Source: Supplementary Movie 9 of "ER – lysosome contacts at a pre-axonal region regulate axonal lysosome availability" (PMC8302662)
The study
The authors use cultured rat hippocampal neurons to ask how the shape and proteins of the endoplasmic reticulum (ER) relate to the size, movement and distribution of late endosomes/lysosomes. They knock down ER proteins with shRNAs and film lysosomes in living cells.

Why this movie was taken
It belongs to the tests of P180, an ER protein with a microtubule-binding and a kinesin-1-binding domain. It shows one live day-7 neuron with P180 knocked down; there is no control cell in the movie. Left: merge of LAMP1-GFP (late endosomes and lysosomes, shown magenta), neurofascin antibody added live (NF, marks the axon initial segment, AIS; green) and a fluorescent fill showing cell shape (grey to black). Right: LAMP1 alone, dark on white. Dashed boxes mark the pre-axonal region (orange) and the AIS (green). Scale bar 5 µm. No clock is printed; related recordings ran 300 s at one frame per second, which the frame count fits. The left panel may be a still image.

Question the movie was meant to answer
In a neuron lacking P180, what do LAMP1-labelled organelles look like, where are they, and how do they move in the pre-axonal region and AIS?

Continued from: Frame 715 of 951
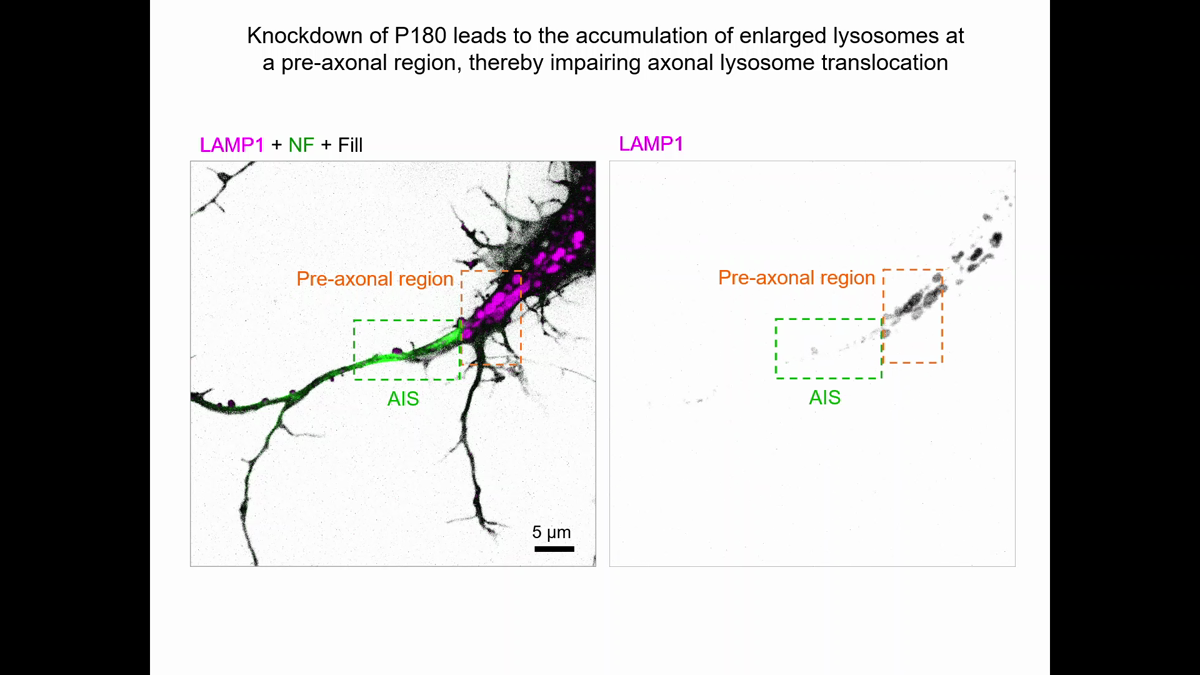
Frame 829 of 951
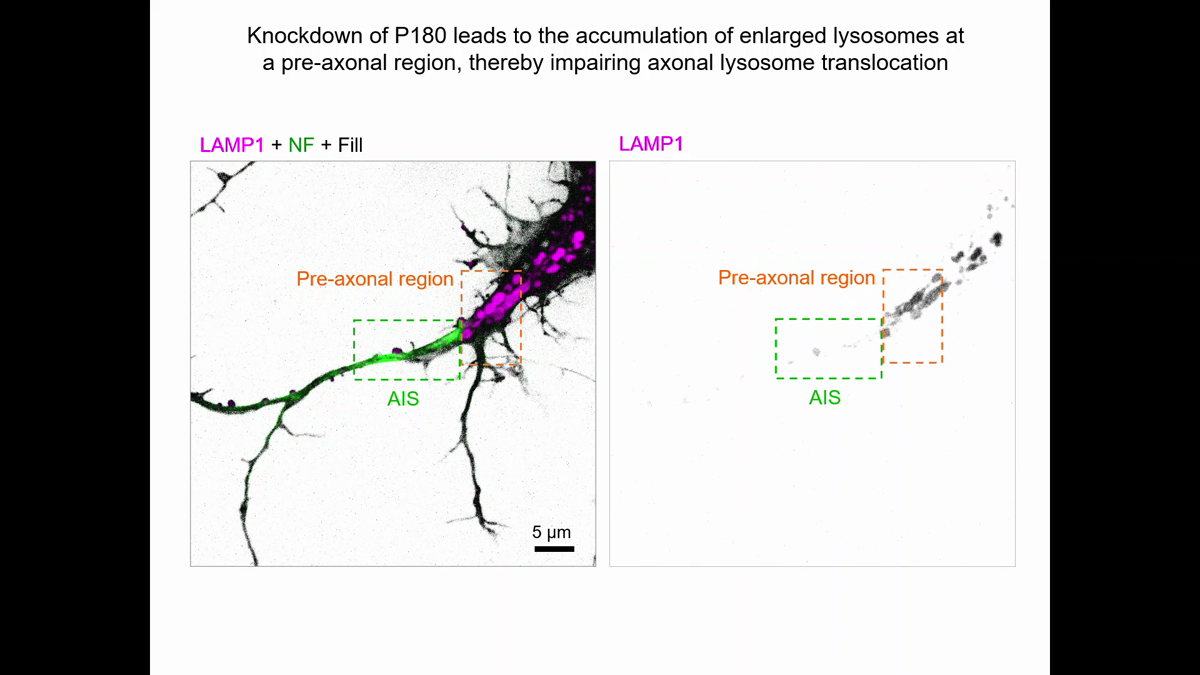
Dynein probably drives the fastest long return here, while a slower carrier moves into the AIS from the soma side. The carrier that had paused in the axon restarts and, over about 13 s, travels 16 µm inward at roughly 1.2 µm/s, past the pale patch. On the soma side of the patch its signal appears to divide: most continues to near the AIS entrance, while a fainter part creeps outward and stops beside the patch. A split and two overlapping carriers would look alike. Soon after, a faint carrier leaves the entrance and advances about 3–4 µm into the AIS at about 0.35 µm/s. This fits slow kinesin-driven entry and is the best sign so far that small carriers can leave the pre-axonal region.

The large LAMP1 organelles remain confined there for this roughly 38 s, and the threshold organelle still does not enter the AIS. The spindle behind it looks lobed again, supporting contact over fusion, while the neighbouring elongated organelle becomes longer and thinner, probably stretched or squeezed without net travel. Toward the soma, two puncta separate where one irregular body lay. They were already a touching pair early in the movie, so parting is likelier than fission.

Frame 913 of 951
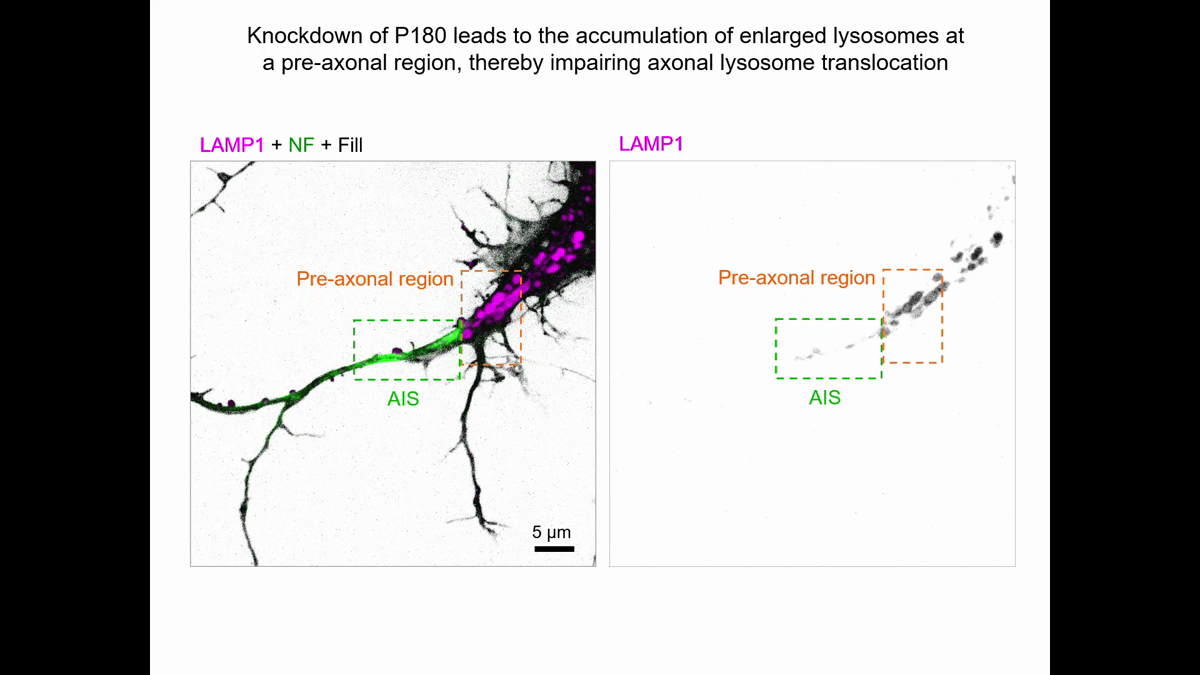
Dynein is probably hauling yet another LAMP1 carrier back through the AIS. About 12 s into this last interval of roughly 30 s, faint elongated material leaves the axon beyond the AIS and moves inward. In the final 9 s it crosses the distal edge of the AIS and comes alongside the pale patch, covering about 7 µm at roughly 0.8 µm/s. It could be an elongated vesicle or a short file of them. It ends where another small carrier has been creeping about 1 µm outward past the patch, so the two may be meeting. On the soma side, the faint carrier that had entered the AIS seems to go a little farther, but other segments there drift back toward the soma, so no sustained outward run follows.

The large organelles remain in the pre-axonal region, where the threshold organelle stays put and a smaller body now stands apart just behind it. The stretched organelle has become plumper, so its elongation was reversible. The two puncta that parted toward the soma move farther apart and then closer again, as independent organelles would. In this cell, microtubule transport works for small carriers while large organelles stall.

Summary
Neurons supply their axons with late endosomes and lysosomes that kinesin moves outward along microtubules and dynein returns; ER contacts can promote fission into smaller carriers (known from other work). In this P180-knockdown neuron, large LAMP1 organelles, several about 1–1.5 µm across, already crowd the pre-axonal region at the start. They stay there for the whole recording of about 300 s. They jostle, stretch and press together, but none is seen entering the AIS, and one remains at its threshold throughout. Fusion and fission are never resolved; the two puncta that part in the soma near 267 s were already a touching pair early on.

Small, faint carriers behave differently. At least five run from the distal axon into the AIS, near 47–73, 135–198, 196–214, 222–257 and 285–303 s, at about 0.6–1.5 µm/s while moving and often with pauses. Dynein probably drives them. Outward movement is shorter and mostly slow, about 0.1–0.4 µm/s; the best entry from the soma side is near 262–272 s. So motors still work on small carriers while large ones stall, and the clear long-range traffic is inbound.

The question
The movie partly answers it. It clearly shows where the LAMP1 organelles are and that the large ones make little net progress: they fill the pre-axonal region in frame 1 and still do in frames 245, 373, 715 and 913. The AIS contains only faint moving carriers and one nearly stationary patch, so the axon is sparsely supplied but not empty. Much of the AIS signal is return traffic: the punctum in frames 245–373 and the streak before frame 601 are carriers arriving from the axon. Slow outward entry of small carriers is likely, but no long outward run is seen; runs faster than about 2 µm/s could be missed at one image per second.

The appearance fits impaired fission or translocation, but there is no control cell. Elsewhere in the paper, Supplementary Movie 10 shows similar crowding in other P180-knockdown neurons, and the control soma in Supplementary Movie 5 has smaller, more dispersed LAMP1 organelles. The control axon in Supplementary Movie 3 is well supplied yet also favours inbound runs, so the inbound bias here cannot be credited to P180 loss.

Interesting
First, large organelles deform along the axon axis and recover, for example between frames 715 and 913. Motors may pull them while tethers or neighbours hold them. I am confident of the shape changes, less so of the forces. Labelling microtubules and ER, then acutely inhibiting kinesin or dynein, would test this.

Second, the pale LAMP1 patch sits in a small side bulge of the axon for the whole movie. Some carriers pass it without stopping, while others pause beside it or within a few micrometres. It may be anchored off the main microtubule track, so size may not be the only limit on movement. Confidence is moderate; local photobleaching and imaging with actin and microtubule labels would distinguish anchorage from replacement.

Third, inbound carriers often slow or stop in the AIS before reaching the soma: one took about 50 s to cover its last 4–5 µm, and another waited about 15 s near the patch. Crowding at the stalled pool, opposing kinesin or AIS tethers could explain this. I am confident of the pauses, not of their cause; comparing pauses in control axons and after clearing the pre-axonal pool would test it.

